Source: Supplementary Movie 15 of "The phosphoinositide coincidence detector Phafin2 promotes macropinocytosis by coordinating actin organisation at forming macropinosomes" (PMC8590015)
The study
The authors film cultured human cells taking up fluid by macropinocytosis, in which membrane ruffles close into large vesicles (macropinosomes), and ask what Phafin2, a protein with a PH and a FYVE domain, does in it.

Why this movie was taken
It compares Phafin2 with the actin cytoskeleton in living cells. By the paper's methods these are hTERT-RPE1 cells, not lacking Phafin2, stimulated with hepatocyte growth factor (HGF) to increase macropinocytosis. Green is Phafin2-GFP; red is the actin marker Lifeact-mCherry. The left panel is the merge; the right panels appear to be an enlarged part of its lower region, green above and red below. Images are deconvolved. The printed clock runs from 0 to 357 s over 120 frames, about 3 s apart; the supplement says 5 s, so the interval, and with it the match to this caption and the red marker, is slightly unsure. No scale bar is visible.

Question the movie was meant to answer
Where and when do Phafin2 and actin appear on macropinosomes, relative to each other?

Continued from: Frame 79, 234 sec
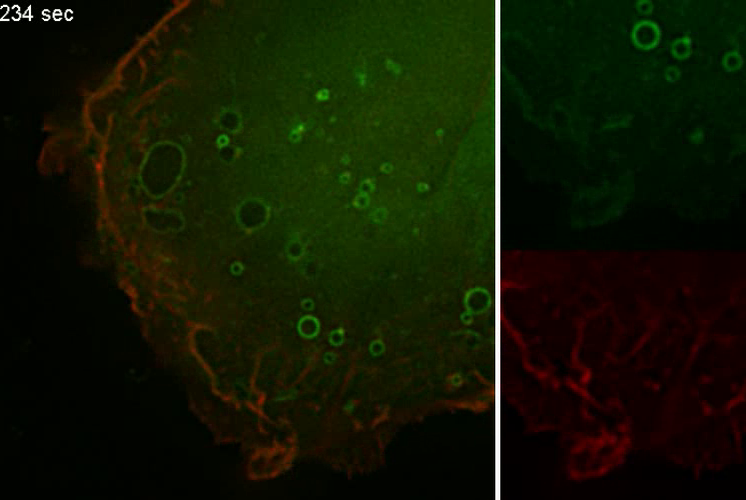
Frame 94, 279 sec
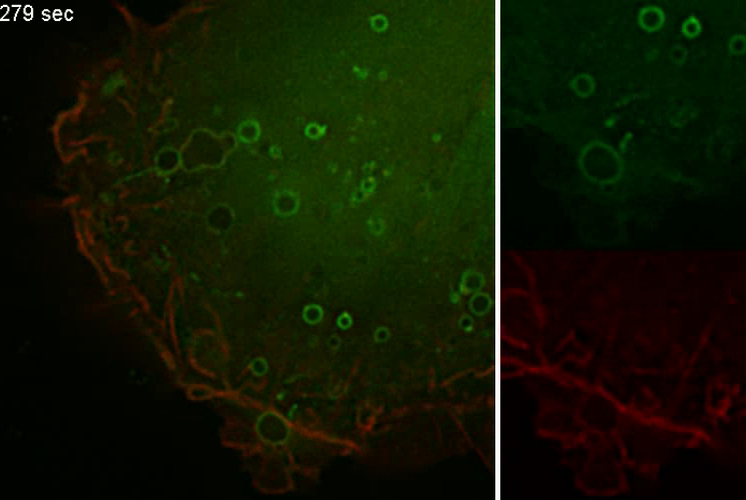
The lower protrusion's actin loop probably closes into a macropinosome, which gains Phafin2 as its actin lets go. By 258 s Lifeact rings a space at the tip with only a faint Phafin2 outline. Phafin2 is clearer by 270 s and forms a complete rim by 279 s, while the nearby actin is down to a bundle and thin folds. This resembles the earlier first visits, though the moment of sealing is unresolved.

Near the protruding corner, the flattened vesicle is squeezed inward. It buckles within a Lifeact rim at 249 to 258 s, pushes out a rounded front lobe through a narrow neck at 258 to 261 s, and by 264 s has passed through, leaving its Phafin2 and actin behind at the neck. The freed space rounds up and regains a Phafin2 rim by 273 to 279 s without a shell. This looks like passage through a gap in cortical actin, followed by second recruitment. Its larger neighbour stays Phafin2-positive but crumples from a smooth oval into a lobed outline as Lifeact strengthens along its rim from about 276 s, so actin is probably squeezing it too.

Farther inward, the largest flank macropinosome shrinks and keeps a brighter Phafin2 rim without a shell, consistent with maturation.

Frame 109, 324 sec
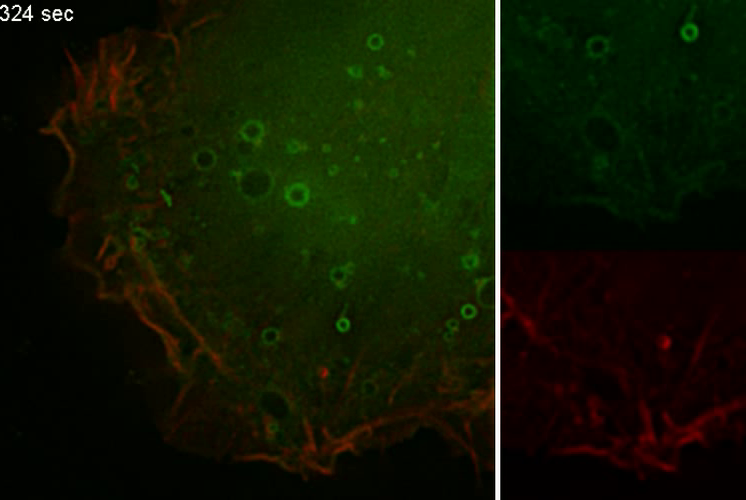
Several macropinosomes leave their early actin and Phafin2 phase together, at different sizes. In the lower protrusion, the new vesicle's Phafin2 rim stays bright past 294 s while a thin, complete Lifeact ring surrounds it; both weaken by 312 s, and a nearly unmarked space remains by 318 s. My earlier reading that actin was simply letting go was therefore premature.

Near the margin, a small Phafin2-positive vesicle is wrapped in actin by 294 s. Its ring is intense at 300 s and outlasts Phafin2 at 309 s. A compact actin spot at 324 s may be its remnant.

Near the protruding corner, the lobed macropinosome is squeezed inward. At 294 s a narrow neck joins an actin-rich rear lobe to a front lobe with a thinner coat. The rear lobe shrinks and is gone by about 303 s as the front fills, then both coats disappear by 309 s and the vesicle rounds up. Its contents have probably been forced through a gap in cortical actin, ending the first Phafin2 phase. The small neighbour keeps an uncoated Phafin2 rim, dimming only briefly. The formerly flattened vesicle's second Phafin2 rim strengthens to 318 to 321 s while it touches the rounded one, then is no longer separate at 324 s, when the rounded vesicle gains a thin rim. The two have probably fused, sharing their Phafin2-binding membrane.

The corner raises spiky actin ridges.

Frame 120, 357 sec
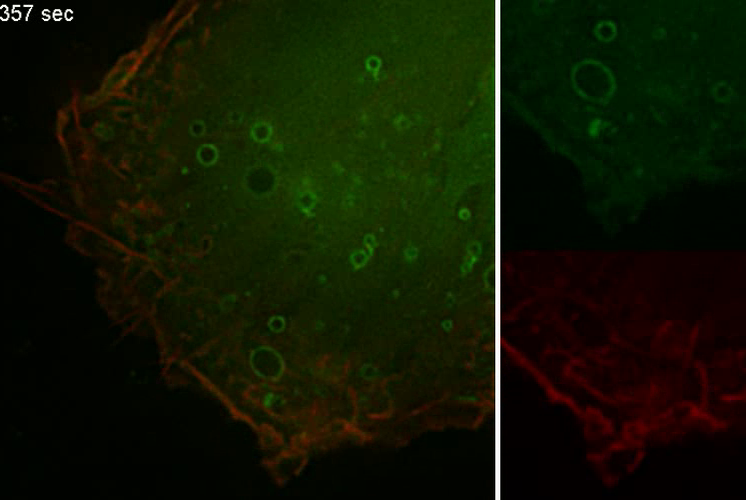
The macropinosome in the lower protrusion completes the two-visit sequence. Nearly unmarked at 324 s, it regains a faint Phafin2 rim by 330 to 336 s and a continuous one by 342 s, which strengthens to 357 s while Lifeact shows only a dark hole. This repeats the shell-free second recruitment, probably as PI3P accumulates. Its smooth oval outline suggests that it is no longer being squeezed.

The compact actin spot nearby flares at 330 s, fragments by 336 s and is gone by 342 s, as expected of a transient shell. The rounded inner macropinosome keeps the thin Phafin2 rim it gained at 324 s, apart from a moment around 336 s when its whole outline blurs, probably out of focus. Its second phase has therefore begun too, perhaps helped by membrane from the vesicle it seems to have absorbed, though it stays weak.

Deeper in, a bright small vesicle travels inward and settles against a larger one from 345 s, without visible fusion. The margin smooths into an actin-edged point, then folds into new loops.

Overall, early Phafin2 usually overlaps an actin coat; later Phafin2 returns after actin clears.

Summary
HGF is known to drive PI3-kinase and Rac signalling, which makes actin-rich ruffles; some seal around fluid as macropinosomes. Here the margin ruffled throughout, while Phafin2 marked many inner vesicles largely free of actin. New macropinosomes passed through two Phafin2 phases, as known from other work (PMC8325962). Near the margin Phafin2 formed a first rim, and actin formed a coat around the same vesicle, thick on small ones (about 48–60 s, 198–213 s) and thinner on large ones (72–87 s, 87–102 s, 126–162 s, 294–309 s). Phafin2 left before or with that actin, leaving a nearly unmarked space. It later returned without a shell, on the first fold vesicle by 81–99 s, the flank vesicle by 114–123 s, the largest macropinosome by 180–204 s and the lower-protrusion vesicle by 330–357 s. PI3P accumulation probably explains this return. The first visit has another basis: the authors' companion experiments report that it needs the PH domain but not VPS34 activity. Actin probably squeezes new vesicles inward: three were pinched into two lobes as they lost their coats (84–87, 258–264 and 294–303 s). Older vesicles rounded and moved inward, some probably fused (by 207, 216 and 324 s), and others extended Phafin2 tubules, a known recycling route (PMC8325962).

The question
The movie answers it largely. Phafin2 appears twice: first near the margin, overlapping an actin coat, then more lastingly after actin clears. The best full sequences are the first fold vesicle (Phafin2 from 45 s, actin shell 48–60 s, unmarked at 66–78 s, Phafin2 again from 81 s), the flank vesicle (Phafin2 66–90 s, actin 87–102 s, unmarked at 105 s, Phafin2 by 123 s), the largest macropinosome (both 126–162 s, nearly unmarked 168–174 s, Phafin2 from 180 s) and the lower-protrusion vesicle (258–357 s). Sealing is never resolved, single sections can lose vesicles from focus, and timing alone cannot show whether Phafin2 controls actin. Supplementary Movie 16 shows this same cell frame for frame from 192 s, labelled Lifeact and stepped at 5 s, so the marker is confirmed but durations on this clock may be about 1.7 times too short.

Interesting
First, coat loss went with passage through a narrow neck. On two vesicles the front lobe had less actin than the rear, and the rear coat vanished last. Vesicles may shed their coat as they clear gaps in the cortex. Confidence is moderate; fast volumetric imaging of Phafin2 with cortical actin, or acute myosin II inhibition, would test it.

Second, the first Phafin2 visit varied from about 12–20 s on small vesicles to 45–95 s on several large ones, up to about 3 µm across. Larger vesicles may take longer to squeeze through. Confidence is low to moderate, as the sample is small; measuring size against first-visit length across many vesicles would test it.

Third, second visits mostly began about 10–30 s after the first ended. One rounded vesicle gained its weak rim just as a Phafin2-positive neighbour disappeared into it (321–324 s), so fusion may deliver PI3P as well as local synthesis. Confidence is low; a PI3P probe alongside Phafin2, with acute VPS34 inhibition, would separate the two.

